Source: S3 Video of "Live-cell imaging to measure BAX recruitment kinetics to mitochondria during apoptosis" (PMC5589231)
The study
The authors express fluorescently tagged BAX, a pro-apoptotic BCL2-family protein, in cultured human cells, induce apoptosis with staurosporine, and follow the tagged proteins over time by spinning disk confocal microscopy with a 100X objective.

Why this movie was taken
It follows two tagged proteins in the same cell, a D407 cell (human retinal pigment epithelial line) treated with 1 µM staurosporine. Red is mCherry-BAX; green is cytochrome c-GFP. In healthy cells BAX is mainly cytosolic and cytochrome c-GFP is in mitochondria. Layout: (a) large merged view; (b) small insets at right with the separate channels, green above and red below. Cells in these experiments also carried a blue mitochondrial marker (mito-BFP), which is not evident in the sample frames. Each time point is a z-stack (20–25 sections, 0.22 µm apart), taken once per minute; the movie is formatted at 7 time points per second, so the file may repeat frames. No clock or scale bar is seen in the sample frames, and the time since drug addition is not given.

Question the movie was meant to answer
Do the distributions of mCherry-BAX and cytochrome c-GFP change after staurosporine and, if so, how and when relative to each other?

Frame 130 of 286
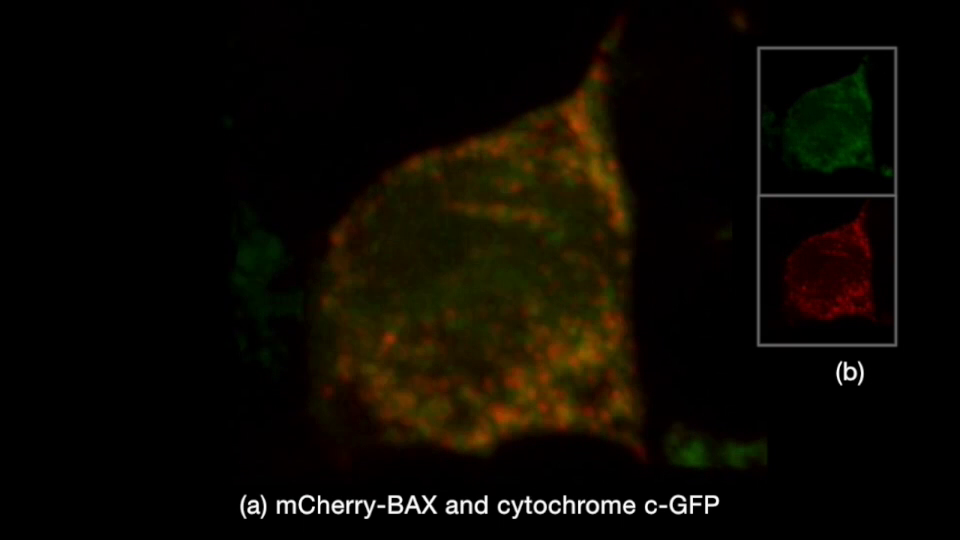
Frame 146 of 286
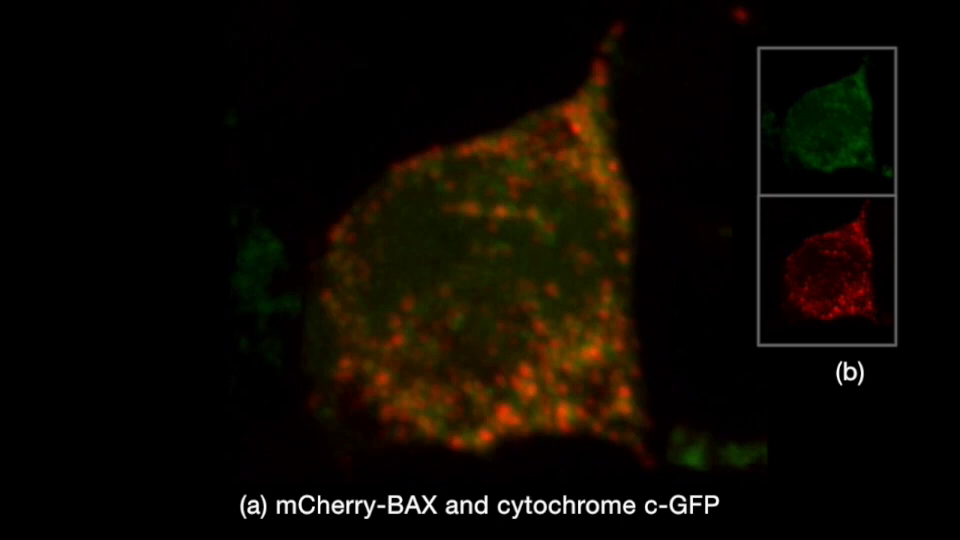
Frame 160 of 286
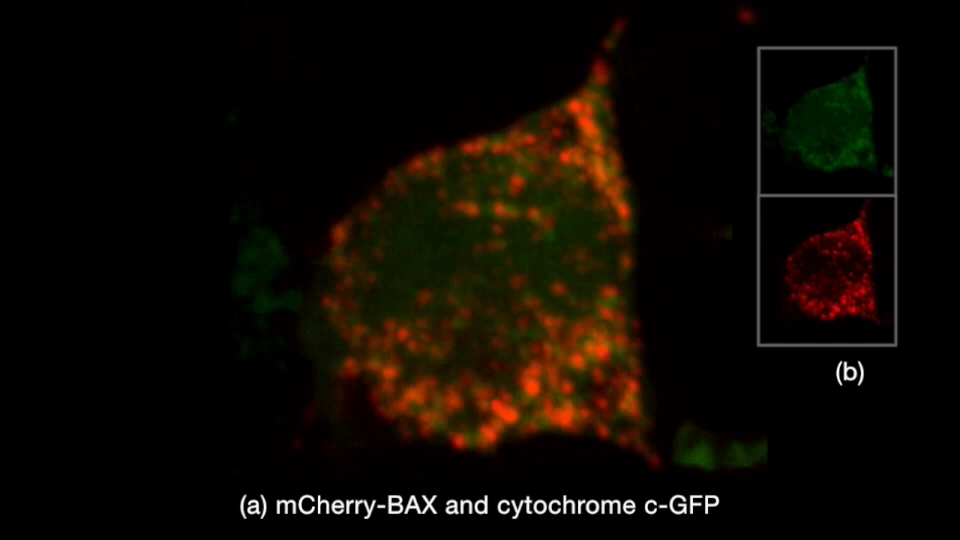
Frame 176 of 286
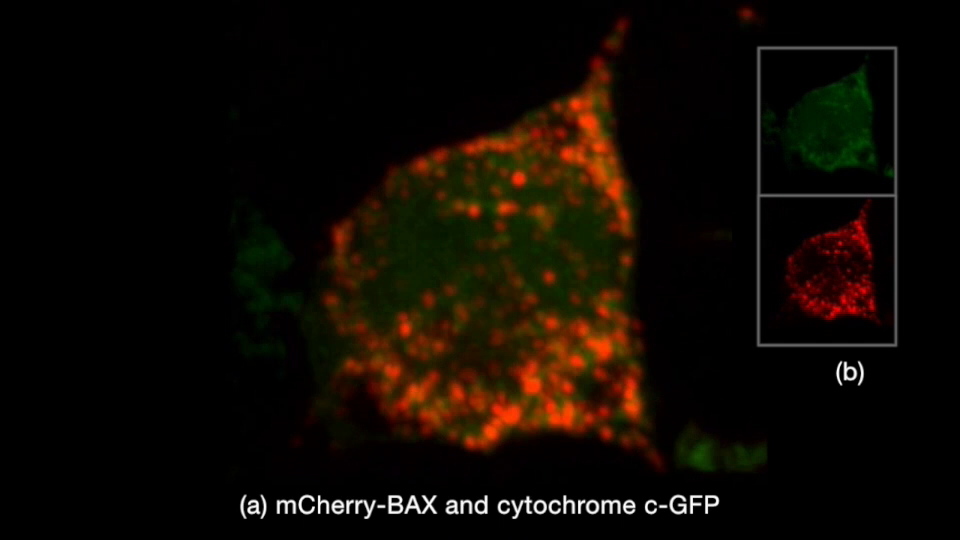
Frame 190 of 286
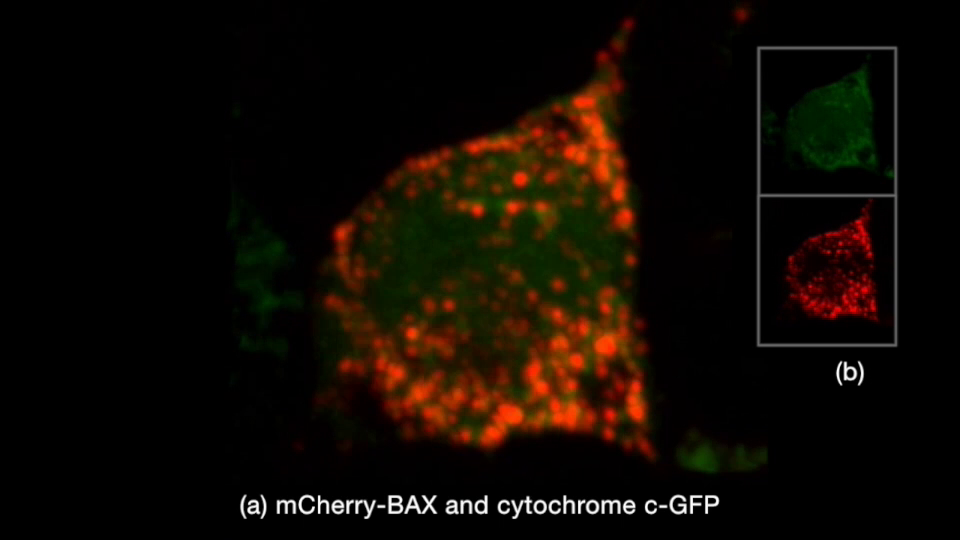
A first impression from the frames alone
A continuous BAX coat breaks up into nearly evenly spaced clusters on one mitochondrion. Seen: at frame 130 mCherry-BAX outlines the thread almost continuously. By 146-160 it has become about three foci with dim intervals, and by 275-286 about four foci sit at nearly equal intervals, keeping their places while they brighten. Known: BAX oligomers assemble on the outer membrane and often sit at constriction or fission sites. Inference: near-regular spacing could arise if each cluster depletes mobile BAX around it and so prevents new clusters nearby, or from a pre-existing periodic feature such as ER contacts, nucleoids or constrictions. Stable spacing with little merging argues against simple coarsening by collision. One thread with few foci cannot establish regularity.

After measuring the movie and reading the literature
BAX beads along a mitochondrion; even spacing unproven
In one dying cell the protein BAX gathers into bright beads along a mitochondrial thread, but weak beads were already there when the coat looked continuous, they drift and regroup, and their spacing is no more even than chance would often give.

When a cell commits to apoptosis, BAX leaves the cytosol and gathers in bright foci on mitochondria. The first reader saw, on one thread above the nucleus, a continuous BAX coat break into evenly spaced clusters that kept their places.

What counts against that comes first. BAX was lost from the interval in one gap, the preselected one, on one thread of one cell. In 14 other focus pairs that were bridged early, none lost half its BAX and one lost any. That test did not manage to link the known gap, so its sensitivity is unproven; but the adjacent gap, a second thread and whole-cell low percentiles also fail to clear.

The beads are real. The file holds 67 one-minute time points. Contrast along the thread rises from a CV of 0.15 to 0.55, with four clear foci at the end. But five weak maxima are already present at frame 125, before the 'coat'. In the one gap BAX rises briefly and falls from about 29 to 8, then returns to 20-30 late. A cytochrome c-GFP ridge crosses it throughout, weak evidence against a clean break.

Even spacing and fixed places are not upheld. Final intervals are 17, 28 and 24 px (CV 0.24); random points kept apart by blur do as well in 13-28% of trials. The central gap goes 30, 38, 28 px; a focus moves about 12 px and back; two early maxima may merge. The even 30/31 px at frame 146 is one picked time point. Whole-cell spacing is more regular than random only with a small assumed exclusion radius, so depletion is not excluded, merely unsupported.

The cause is untested. Thread BAX triples while nuclear BAX falls, which suggests supply from the soluble pool, but total displayed red rises about 70%, so the source is inference. In S1, one cell, BAX follows the mitochondrial marker and then turns punctate, without loss between foci; S2 is unusable.

The source paper reports diffuse-to-punctate recruitment and times it at isolated foci (Figs 2, 6, S3, S5). I found no spacing or interval measurement. The nearest paper opened, PMC6851089, puts BAX puncta at fission sites and proposes coalescence with late recruitment; focus growth is followed in PMC8901441.

Commitment: ordinary BAX focus formation, about 75%. What remains is one clearing gap, not an established effect.

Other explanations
1. Local coalescence: BAX in the interval drains into neighbouring foci (about 20% that it contributes in this gap). For: trough 29 to 8 in about 3 min as neighbours grow; possible 497+521 to 513 merger. Against: 0 of 14 other gaps, the adjacent gap and the second thread do not clear; trough later returns to 20-30; the thread moves and z-blur could mimic it.

2. Thread divides into pieces with one focus each (about 35%). For: same-laboratory work places BAX puncta at fission sites. Against: a cyt c-GFP ridge still crosses the gap, +15 to +23 over flanks at frames 146-240 and +24 to +37 later. That evidence is weak: residual dim green, overlap and blur could bridge two pieces, and mito-BFP is not shown.

3. Lateral inhibition by depletion (about 5%). Thread spacing fits hard-core random placement. Whole-cell nearest neighbours: with a small exclusion radius (6.5-6.8 px) observed spacing is larger and more regular than null (14.0-14.2 px, CV 0.25-0.27, against 12.1-12.2, CV 0.36-0.37), which is in its favour; with 9-10 px the CV is within null although the mean at frames 146 and 286 is still slightly high. Since blur and peak detection impose an exclusion radius, this is inconclusive.

4. Pre-existing periodic sites (about 10%). No marker; cyt c-GFP before release shows no obvious matching period by eye, not tested formally.

5. Artefact: repeated frames removed; saturation limits only late brightness; the beads themselves are real.

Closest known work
NEAREST: PMC6851089 (opened; same laboratory). BAX puncta accumulate at fission sites, fragmentation follows completion of recruitment; it proposes coalescence of oligomers plus late recruitment, and cites aggregates at discrete places on tubules. Same phenomenon. What is left as new: only the one clearing gap and the spacing numbers, neither established.

PMC8901441 (opened): individual mEGFP-BAX foci grow on mitochondria; BAK goes from homogeneous to foci. Differs: stoichiometry, no spacing in passages read.

PMC6361589 (opened): BAX punctae, then larger foci; cites Nechushtan 2001 and Karbowski 2002 (not opened).

PMC11043412 (opened): live STED of growing BAX rings on fragments. PMC4755111 (opened): rings and compact clusters. PMC10521527 (opened): diffuse-to-punctate BAX in retinal ganglion cells. None addresses spacing in the passages read.

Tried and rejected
Thread regularity against hard-core random placement: not significant. Whole-cell nearest-neighbour regularity: first mask included background and was discarded; repeat depends on exclusion radius. Clearing of gaps across the cell: 0 of 14 by half, but the known gap was not linked, so the negative is limited; whole-cell percentile also negative. Total-red conservation, to test redistribution: rises about 70%, so it cannot separate supply from display effects. S1 thread kymograph not possible (movement); mask statistic used, red saturated late. S2 not usable. No pixel calibration.

